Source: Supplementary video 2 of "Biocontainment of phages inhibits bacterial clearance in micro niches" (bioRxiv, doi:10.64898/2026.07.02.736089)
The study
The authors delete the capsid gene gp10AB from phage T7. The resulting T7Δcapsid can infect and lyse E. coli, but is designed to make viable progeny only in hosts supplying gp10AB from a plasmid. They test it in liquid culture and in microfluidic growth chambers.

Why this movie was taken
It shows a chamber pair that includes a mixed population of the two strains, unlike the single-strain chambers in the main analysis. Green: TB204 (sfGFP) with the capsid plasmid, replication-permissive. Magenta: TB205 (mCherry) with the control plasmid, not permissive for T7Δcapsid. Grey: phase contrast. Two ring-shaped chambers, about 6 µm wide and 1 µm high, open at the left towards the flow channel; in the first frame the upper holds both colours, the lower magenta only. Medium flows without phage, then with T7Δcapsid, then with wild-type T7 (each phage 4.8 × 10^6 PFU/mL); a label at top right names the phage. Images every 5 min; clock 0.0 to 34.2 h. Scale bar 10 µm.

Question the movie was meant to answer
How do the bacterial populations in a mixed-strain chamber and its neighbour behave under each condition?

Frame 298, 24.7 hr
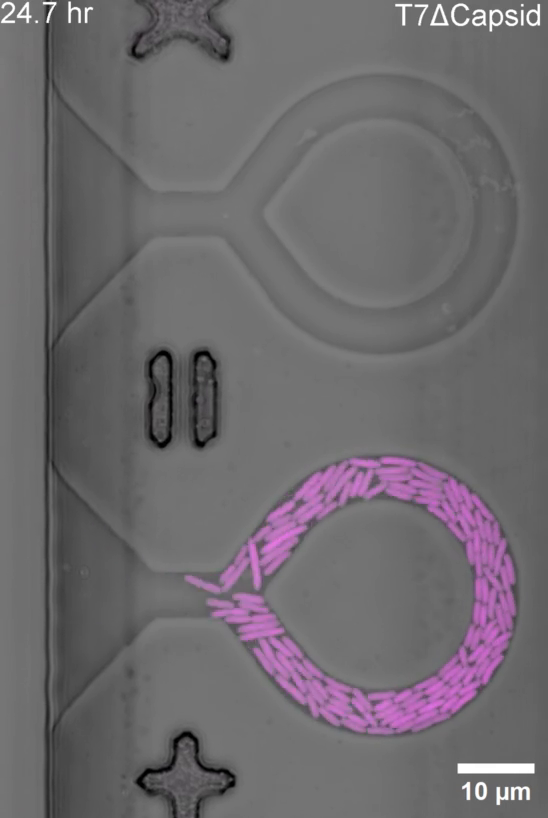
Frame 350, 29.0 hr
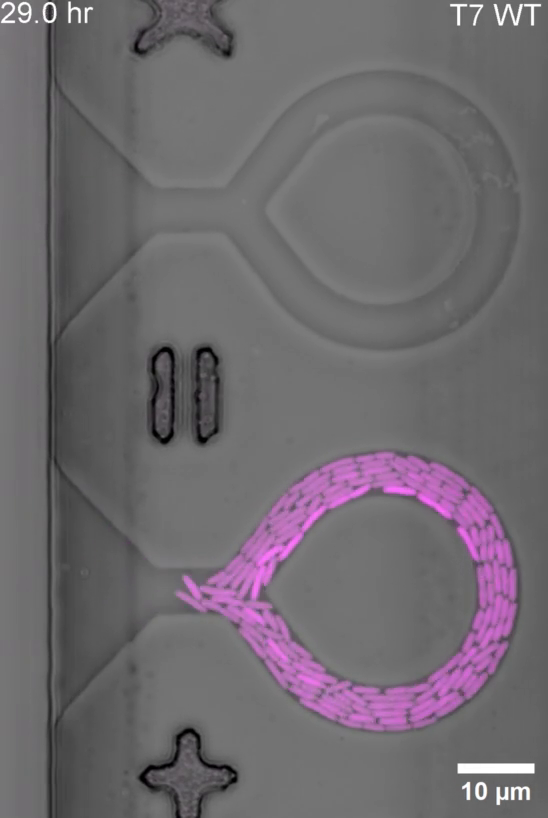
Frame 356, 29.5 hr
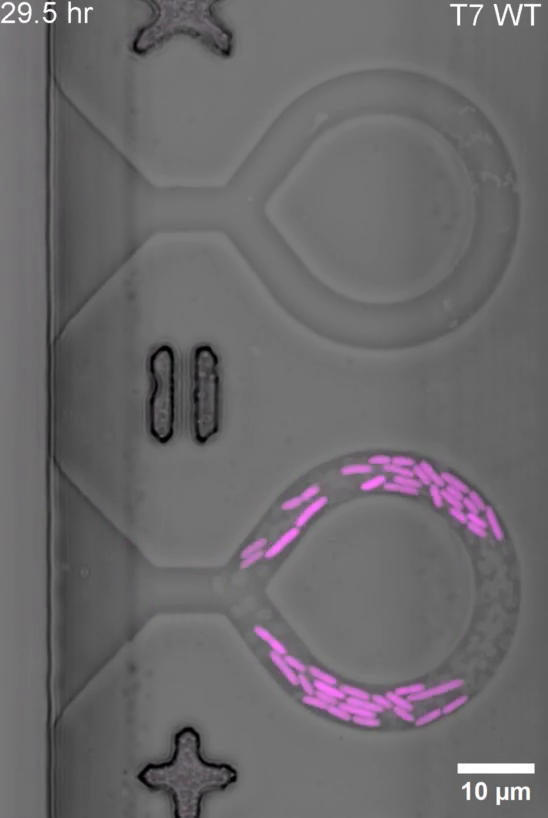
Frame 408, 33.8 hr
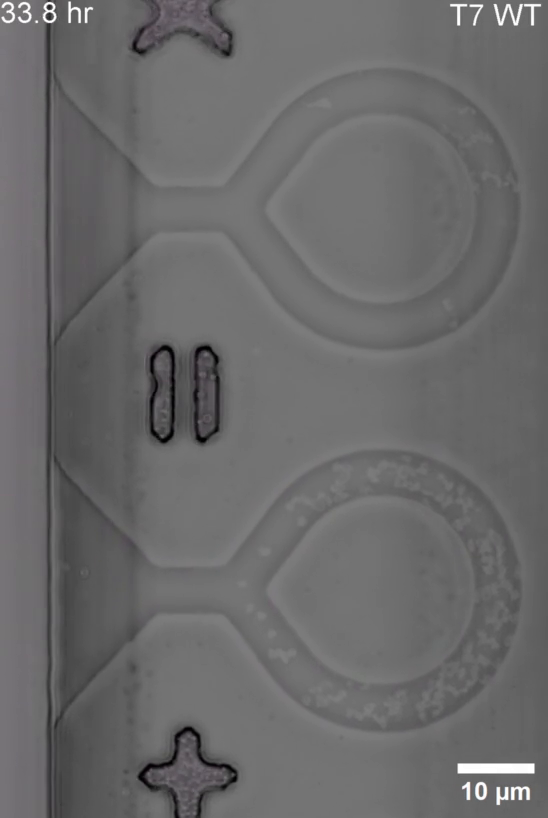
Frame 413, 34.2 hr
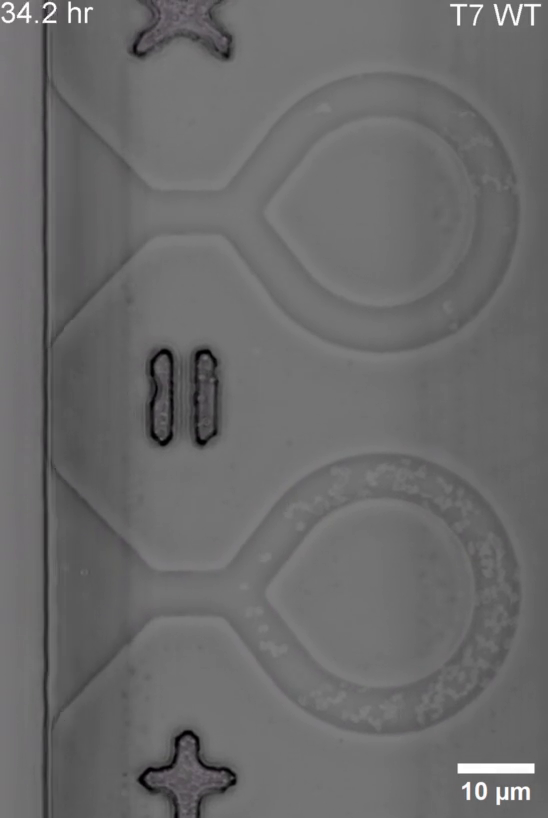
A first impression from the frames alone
The second wild-type lysis round empties the mouth while cells bordering the first lysed arc remain. By 29.3 h the far side has lysed. By 29.5 h most cells around the mouth and adjoining upper arm are gone, yet clusters touching both borders of the deep arc still carry mCherry. Phage diffusing from the deep arc should reach those border cells first. Possible explanations: better-fed mouth cells complete T7 infection sooner (latent period is known to depend on host growth), border cells were infected but poorly nourished, a second founder phage entered at the mouth, or mouth cells were flushed. Rounded pale bodies near the mouth favour at least some lysis there.

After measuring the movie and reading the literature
Second phage lysis round starts near the mouth
In one ring of bacteria under wild-type T7, after the cells at the back burst, 16 of 21 cells near the open mouth had gone about 20 minutes later, while 16 of 17 cells beside the first burst patch were still there and went 5 minutes or more after that.

What cannot be decided comes first: the movie has no reporter of T7 infection, no measure of nutrients and one image per 5 min, so why the mouth goes first is untested.

What is seen is clear in this ring. Wild-type T7 clears the mCherry chamber in two bursts. The far side lyses at frames 351-353, the rest mostly at 356-358, and the last cell is gone by 362. At 356, 16 of 21 mouth cells present one frame earlier had gone, against 1 of 17 beside the lysed arc. The difference is small in time, mostly one or two frames, and the very last cell sat on the upper mouth shoulder. Pale ghosts remain at the mouth for hours, which an earlier flush did not leave, so some mouth cells lysed in place. Ghosts are fewer than lost cells, so others may have been washed out.

In the companion movie, 13 of 18 chambers show a first patch, a pause and a second collapse 20-30 min after the first. Survivors become stiller than before in 11 of 13, two of them barely; M0 and M6 do not. This suggests that most were already infected together, but less crowding could also still them, and I did not run that control.

If most cells are infected together, travel time from the patch need not set lysis order, which softens the apparent paradox. The order elsewhere is only a tendency. Mouth cells preceded the rest in 10 of 12 testable chambers (p=0.027), but in 3 of 5 with the strain and phage of this finding. Border cells outlasted mouth cells in 10 of 12 (p=0.15), and all other cells in 9 of 13 (p=0.21). M6 and G6 clearly reverse. In six of the 12 the first patch itself lay near the mouth; among the other six, 5 agree, a split made after seeing the data. An earlier measure without renormalisation pointed the other way.

Flushing, a slightly earlier infection at the mouth, and high multiplicity at the border remain open. The nutrition idea rests on known host dependence of phages, yet the nearest theoretical paper treats T7-like lysis time as constant.

The preprint's Figure 4 plots one value per chamber and its text describes neither pause nor order. T4 work in narrow channels found no positional difference in death. I rate this a modest new case of known phage biology. Imaging every 30 s with a T7 expression reporter, at two medium supplies, would separate onset of infection from its length.

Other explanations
(1) Flushing of mouth cells: neck open to flow, flush at 348, fewer ghosts than lost cells; against, ghosts persist and losses extend up the lower arm. Main cause 25%. (2) Slightly earlier or independent infection at the mouth from phage in the channel: one pale body already in the neck at 355 and one frame of head start suffices; against, mouth-first in 5 of 6 chambers with deep or side patches. 20%. (3) Border cells delayed by very high phage multiplicity: fits border-later 10 of 12, but border vs all other cells is only 9 of 13, p=0.21. 10%. (4) Chance in one event plus 5 min sampling: TB205 mouth-first only 3 of 5. 15%. (5) Contiguous front outward from the deep arc: against in this ring (16 of 21 mouth cells gone when 1 of 17 border cells was); G6 and M6, where border went first, are compatible with such a front.

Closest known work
Nearest opened: PMC8509860 (passages): E. coli under T4 in mother-machine channels, no significant difference in death along the channel. Same: live imaging of open-ended chambers. Differs: T4, up to 6 cells per channel, no cell-to-cell epidemic. PMC13483400 (passages): a model paper stating that slow host growth slows phage production and that T7 keeps lysing starved hosts with growth-dependent burst size (citing You et al. 2002, not opened). Same: the physiology effect. Differs: no spatial data; its T7-inspired phage has constant latent period, which is against the nutrition reading. PMC3386622 (keyword query, no match; only abstract seen): vulnerability of clonal arrangements. PMC13082703, PMC5569994: abstract openings only. Left as new: a small mouth-before-border order within the second lysis round. Nine of ten searches used; paywalled work not covered.

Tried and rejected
Bin survival without renormalising to pause occupancy gave positive correlation with distance from the patch (main +0.35, most chambers positive), against the reading; border bins were already half empty, so it was replaced by renormalised survival (main -0.27) and cell segmentation. First renormalised run failed on an index error. Correlation inside the overlap did not clearly show arrest; high-pass correlation did in 11 of 13. Deep-arc ghost blobs merge and are not cell counts. M3, M4, M5, G3 and G7 had no usable pause and M8 no mouth cells left to test. Plateau limits were set by eye after seeing curves. The earlier draft's 25-30 min interval is corrected to 20-30 min, and its phrase 'wherever the first patch lay' is withdrawn.

